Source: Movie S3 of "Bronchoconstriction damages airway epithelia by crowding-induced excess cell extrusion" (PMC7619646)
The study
The authors treat living mouse lung slices with methacholine (MCH), a drug used to make the smooth muscle around airways contract, and examine the epithelial lining. Slices come from unprimed mice or from mice immune-primed with ovalbumin (OVA) or house dust mite to model asthma.

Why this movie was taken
It is the OVA-primed example in a set that also includes unprimed and house dust mite-primed slices. The slice, from a mouse primed by the "OVA A" protocol, was treated with 0.5 g/mL MCH and imaged live for 30 min. It is a single panel that appears to be colour transmitted light (brightfield is stated for the companion Movie S1); no fluorescent marker is mentioned, so colours do not report a molecule. The printed clock (min:sec) runs from 00:00 to 30:00 over 61 frames, so about 30 s apart if evenly spaced. A white scale bar is drawn but its length is not stated. No structures are labelled in the first and last frames.

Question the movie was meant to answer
Does the airway or its epithelial lining change during MCH treatment in an OVA-primed slice, and if so how, when and where?

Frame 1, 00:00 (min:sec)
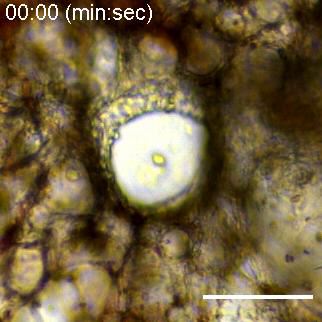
The open airway in this living lung slice is cut across, so its smooth muscle can squeeze the lumen and the epithelial lining without any input from nerves or breathing. In mouse airways generally, a sheet of ciliated and secretory cells faces the lumen, with smooth muscle wrapped outside it and alveolar walls tethering the airway open. Methacholine acts on muscarinic receptors, mainly M3 on the muscle (PMC3652127), raising calcium and driving actomyosin shortening. As the ring tightens, the lining must fold, thicken or crowd, and in other epithelia crowding makes live cells extrude (PMC12571905). OVA priming adds inflammation and heightens contraction in the whole animal, yet in slices small airways from chronically challenged mice narrowed more slowly and less sensitively than controls (PMC3765301), so a stronger squeeze cannot be assumed here.

At time zero the airway is relaxed or only slightly contracted: its lumen is wide, nearly round and largely clear. The epithelium is best seen along one arc, as a granular, cobbled band with a mostly smooth luminal edge; elsewhere the wall is dark and its layers, including the muscle, cannot be separated. A few small rounded bodies bulge within and at one edge of that arc, perhaps cell tips or cells already loosening. The refractile body within the lumen could be a shed cell, mucus or debris; its origin is unknown. Airspaces surround the airway.

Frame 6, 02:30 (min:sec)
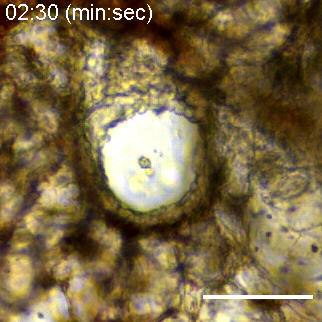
The airway smooth muscle has not measurably narrowed the lumen in these first two and a half minutes: the opening keeps about the same width and is, if anything, slightly taller. The airway and surrounding alveolar walls shift together, so this is the slice moving rather than the muscle ring closing. Methacholine may still be diffusing into the tissue, or early muscle tension may be too small to overcome the alveolar tethers; calcium and force are not visible here.

The epithelium now shows a scalloped luminal edge, with small bulges along the thick arc and a thinner cellular band around the opposite wall. Most of this appears abruptly between 02:00 and 02:30 with a jump in focus, so it cannot be read as new folding or crowding. The smooth edge noted at time zero therefore partly reflected the focal plane. One of the rounded, dark-rimmed bodies in the arc lies at the luminal margin by 02:00, and after the jump a dark notch occupies that same spot, so the notch is probably this body seen at another depth. The body in the lumen is now a granular, roughly cell-sized particle with smaller specks nearby, already present before any constriction, so it is not evidence of contraction-driven extrusion.

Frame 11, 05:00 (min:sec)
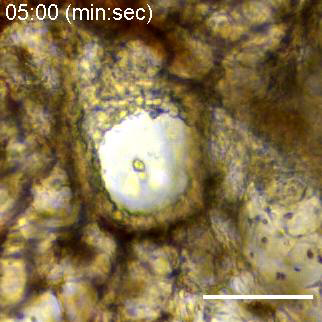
The clear lumen starts to shrink slowly in these minutes: since 03:00 it has lost roughly a tenth of its area, mostly from side to side. The outer wall and the alveolar walls around it are not drawn inward; they drift together, so this is not yet a whole ring tightening. Relative to that drifting tissue, the wall opposite the notch has begun to move toward the centre, while the thick arc has not. This could be weak, uneven early shortening that moves only the innermost wall, or a sloping wall seen at a slowly drifting focal depth.

The epithelium along the thick arc now resolves gradually into rounded, bright cell profiles in rows, and the side wall next to it takes on a more beaded edge. The cells may be bulging as their base shortens, but such a small change in lumen size makes strong crowding unlikely, and focus explains part of the change. At the notch, a rounded, roughly cell-sized outline can now be made out, touching the lumen. No cell is seen leaving the epithelium; the lumenal particle stays put, apart from drifting with the tissue.

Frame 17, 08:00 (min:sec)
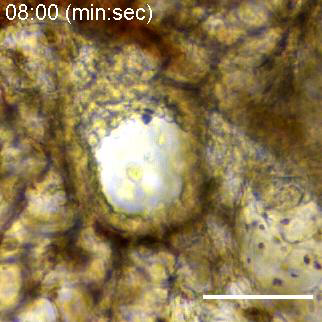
The clear lumen goes on shrinking a little, now by about a tenth or slightly more of its 03:00 area, and the loss comes from the inner wall rather than from a tightening outer ring. Relative to the drifting tissue, the wall opposite the notch has advanced by about a tenth of the lumen's radius and the flank beside the notch by slightly less, whereas the thick arc only drifts with its surroundings. Tissue just outside the wall hardly converges. The muscle is therefore either barely shortening, held by the alveolar tethers, or shortening in a way that displaces mainly the lining; a sloping wall in slowly drifting focus could mimic this.

In the thick epithelial arc, rounded cells now show dark borders, giving a net-like pattern, but the lumenal particle abruptly loses its crisp outline between 05:30 and 06:00, so a focal shift probably explains much of this. At the notch, the rounded outline already present turns into a compact dark body in one step between 06:00 and 06:30, which also suits a change of depth better than a cell suddenly rounding or dying. It touches the lumen and has not detached.

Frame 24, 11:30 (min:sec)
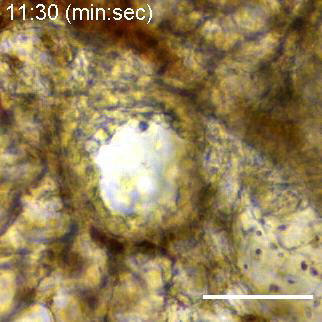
The lining keeps advancing, and the clear lumen has now lost between about a seventh and a quarter of its 03:00 area, with both dimensions smaller. The advance is uneven: the wall opposite the notch leads and the flank beside the notch follows, while the thick arc stays with the drift of nearby tissue. The opposite lumenal edge stays nearly in place as the tissue outside it shifts away, so cells fill the difference. The outer wall shows no clear matching contraction, so the lining and innermost wall, rather than the whole ring, are encroaching on the lumen.

Along the side and far walls, the thin, crisp epithelial edge gives way from about 10:00 to a broader, granular band of rounded cell profiles. Cells on a shortening base would probably become taller and bulge like this. The lumenal particle blurs over the same minutes, so changing focal depth could also broaden the band, although the small specks near it keep their contrast.

The dark body at the notch looks rounder and more exposed to the lumen, but it moves with the arc and still touches it. A cell beginning to extrude is possible; no detachment is visible.

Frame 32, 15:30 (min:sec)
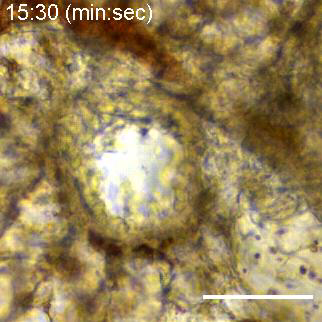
The epithelium is encroaching on the lumen more clearly than the airway as a whole is narrowing: the clear area is down by a quarter to two-fifths since 03:00. On the flank beside the notch, one rounded cell with a sharp rim stands out from its neighbours at 13:00 and bulges into the lumen by 14:30; by 15:30 its outline is lost in an overhanging, granular lobe. In a companion unprimed slice, cells that the authors mark as extruding look similar, rounded on the lumen edge yet still resting on the wall. This cell may therefore be extruding, though a bulging cell or a developing fold would look alike. The lumenal particle is now a diffuse blotch, but the specks near it stay sharp, so focus alone is a poor explanation.

The dark line within the thick arc does not move inward beyond the drift, so it gives no sign of muscle shortening there. Along the side wall, the cell band looks thicker and a dark curved boundary emerges at its outer side, perhaps the epithelial base or the muscle layer.

The dark body at the notch becomes less round and more wedge-shaped while staying attached. No cell has visibly floated free.

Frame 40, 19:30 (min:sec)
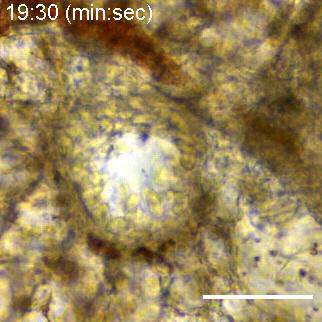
The epithelium keeps closing in on the lumen, while the outer airway wall shows little matching contraction. The overhanging lobe beside the notch loses its separate outline by about 17:00, as the recess beneath it fills with rounded cells. From 18:00 a dark border marks the new lumenal edge there, well inside the former wall. The clear opening is now narrower and, even more, shorter, having lost roughly two-fifths to a half of its 03:00 area, yet the dark boundary outside the side wall has hardly moved and tissue just beyond the wall has converged by only a few hundredths of its radius. Cells on a modestly shortened base could be crowding inward, but swelling, or a sloping wall entering focus, could look similar.

In the thick arc, the dark line breaks up into borders between rounded cells around 16:00–17:00. Toward the opposite wall, more cell profiles now stand in the lumen's margin, though partly through focus.

The dark body at the notch stays attached and moves inward with the arc. No cell visibly detaches, so crowding is plausible, while the rounded cells along the margin could include some that are extruding without floating away.

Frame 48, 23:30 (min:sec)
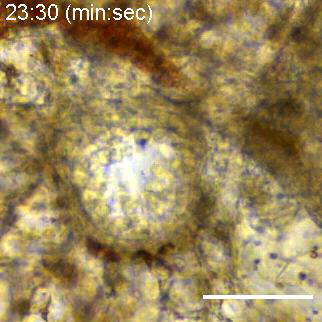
The epithelium now crowds the lumen from several sides, reducing the clear opening to an irregular gap of half its 03:00 area or less, while the outer airway boundary and the dark tissue against it barely move. Rounded cell profiles beside the notch spread into a multicellular cluster by about 21:00. Profiles on the opposite side then multiply and merge into a broader lobe. The lining is therefore occupying lumen that ring narrowing alone would not remove. A modestly shortened muscle base could drive this by buckling and packing the cells, but swelling or a sloping wall seen through the opening remains possible. The small specks in the lumen keep their contrast, which argues against a large focal shift; the larger lumenal particle can no longer be picked out.

In the thick arc, the rows of round cells give way to streakier tissue along the wall, perhaps subepithelial or muscle layers, or a different depth. The dark body advances slightly, and from about 22:00 a rounded, pale profile appears between it and the arc. It may be riding on a bulging cell or starting to loosen. Neither it nor any rounded cell visibly breaks free; cells extruding but still resting on the lining would look the same.

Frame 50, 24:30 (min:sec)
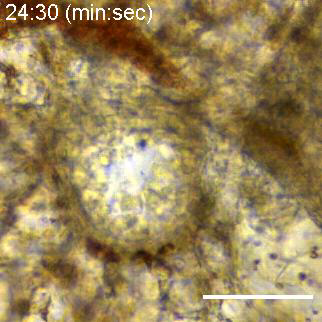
The epithelium keeps filling the airway from within, now mostly at the end of the gap opposite the notch. There the clear lumen still reached deep between the two cellular sides at 23:30, but by 24:30 rounded profiles occupy much of that recess, with thin bright seams between them. The seams may be remaining fluid-filled clefts between crowded cells or folds. The outer airway boundary and the dark tissue against it stay in place, so further ring shortening is not visible over this minute. Cells already packed by earlier, modest shortening could still be rearranging or bulging, though swelling or deeper lining coming into focus remains possible.

The dark body becomes rounder and more compact, with a pale strip separating it more clearly from the dark line in the arc. This modestly revives the possibility of a loosening cell, but it hardly advances and still lies against pale tissue at the margin. No detachment is visible.

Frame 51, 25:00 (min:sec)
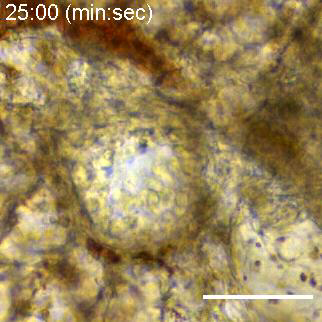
The outer ring of the airway shows no further shortening over this half minute, and most of the change inside it comes from a new focal depth, because tissue and specks far beyond the airway change sharpness at the same time. The clearer view is still useful: a thin, dark curved boundary, probably the epithelial base or adjoining muscle, now runs crisply along the side wall, close to where it lay before. Rounded profiles pack the space inside it, leaving only a small hazy clear area toward the notch. This fits a lining that fills the lumen within a barely narrowed ring, although a sloping wall seen through the opening would look similar.

The bright seams opposite the notch vanish, so my reading of them as fluid-filled clefts is weakened. The dark body also loses its compact outline, undercutting the hint that it was loosening. A wedge-shaped dark patch sharpens on the side-wall margin, perhaps a gap or cell between bulges. No cell visibly detaches.

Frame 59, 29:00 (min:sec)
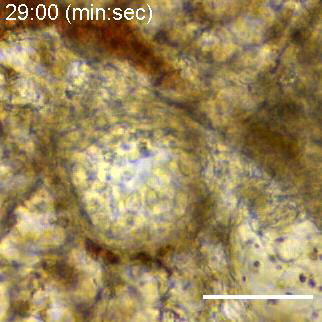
The lining, or cells resting on it, now covers nearly all of the former lumen, while the outer ring stays put: the dark curved boundary along the side wall and the tissue outside it hardly move in four minutes. The remaining hazy gap shrinks gradually to a narrow, slanted sliver below the dark body. From about 27:00, rounded profiles emerge on the notch side of that gap; one becomes a dark centre with a bright rim by 28:30 and persists. These are probably cell tips bulging into the last free space, since no new muscle shortening is visible.

The profiles now form an almost continuous mosaic, so some may belong to a sloping wall seen face-on, or be loose cells packed together; this view cannot separate these. The wedge-shaped patch shrinks as bright profiles close around it, which fits a gap between bulges better than a cell. The dark body stays in place and blends into the gap's edge. No cell visibly breaks free.

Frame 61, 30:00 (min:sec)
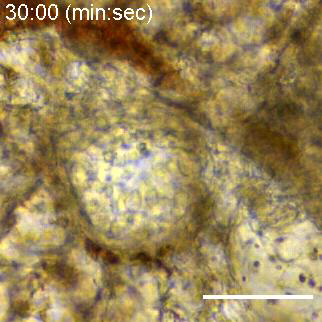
The epithelium narrows the last clear gap only slightly in this final minute, by about a sixth, with no further shortening of the outer ring: the dark curved side-wall boundary and surrounding tissue stay in place. The slanted gap below the dark body changes little until 29:30. At 30:00 a small hazy patch remains, crossed by a faint profile near its middle, and the dark line along its notch-side edge has faded. Cell tips may be meeting across the remaining space, though a change this small could also be focal.

Over 30 minutes, this primed airway therefore goes from an open lumen to one almost covered by rounded cell profiles. The loss is gradual from about 03:00, with most of it after 11 minutes, while its outer ring narrows little. Modest muscle shortening that crowds and buckles the lining could explain this, but cell swelling, loose cells or a sloping wall entering focus remain possible. The dark body, probably present since the start, never visibly detaches. Rounded cells on the lining could still be extruding ones, since extruding cells need not float away, so the movie shows a crowded-looking lining, leaves extrusion plausible, and cannot by itself show an effect of priming.

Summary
Methacholine normally makes airway smooth muscle shorten through muscarinic receptors, and the epithelium inside the ring must then fold, thicken or crowd. Here the lumen starts wide and nearly round (00:00). From about 03:00 its clear area falls steadily: by roughly a tenth at 08:00, a seventh to a quarter at 11:30, and two-fifths to a half at 19:30. The inner wall opposite the notch leads, and the flank beside the notch follows; there a rounded, sharp-rimmed cell bulges at 13:00–15:00 and merges into a lobe by 15:30. By 23:30 cells from opposite sides leave an irregular gap, and by 30:00 a near-continuous mosaic covers all but a small hazy patch. The dark boundary along the side wall barely moves, and tissue just outside converges by only a few hundredths, so ring narrowing alone does not explain the loss of lumen. Modest muscle shortening that buckles and packs the lining is the likeliest cause. Cell swelling, loose cells or a sloping wall entering focus could contribute, especially across the focal shifts (02:30, 06:00, 25:00), although specks in the lumen keep their contrast from about 07:00 to 24:30.

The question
The movie answers largely yes for the lining. It advances gradually from the first minutes, first opposite the notch and along the flank beside it, and fills most of the lumen by 24:30–30:00. The airway's outer ring changes little, so muscle contraction is inferred rather than measured. Crowding is well supported in appearance. Extrusion is plausible but not proven: no cell floats free, yet the cells marked as extruding in the companion unprimed movie also stay on the wall as rounded bodies. In that unprimed airway the clear lumen does not shrink over 15 min. In the companion house dust mite airway it loses over half its clear area by 15 min and fills with similar rounded profiles. The contrast fits an effect of priming, but one airway per condition, without an untreated control, cannot establish it. True closure is uncertain in a single focal view.

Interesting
1. The lining fills the lumen although the outer ring hardly narrows. The cells may be buckling, swelling, extruding or loosening rather than simply being squeezed. I am fairly sure of the mismatch in this view, but not of its cause. Time-lapse z-stacks with membrane and smooth-muscle labels would measure cell volume, height and ring perimeter, and exclude a sloping wall.

2. The encroachment is slow and continues for nearly half an hour. In one mouse slice deformation peaked about 1 min after methacholine (PMC4989902), and in slices from OVA-challenged mice narrowing was delayed by about a minute and slower (PMC3765301). So the muscle may act early while the lining keeps deforming. My confidence is moderate for the timing and low for the mechanism. Muscle calcium imaging, vehicle controls, and muscarinic or myosin blockers would separate these.

3. The dark body at the notch probably is a rounded body already in the lining before 02:30, seen at another depth, because the notch appears where that body sat. It stays at the margin to the end, while the wall opposite advances first, so it does not mark where closure begins. It could be a loosening or dying cell, or trapped material; my confidence is low. Epithelial and death markers, followed in several airways, would test it.

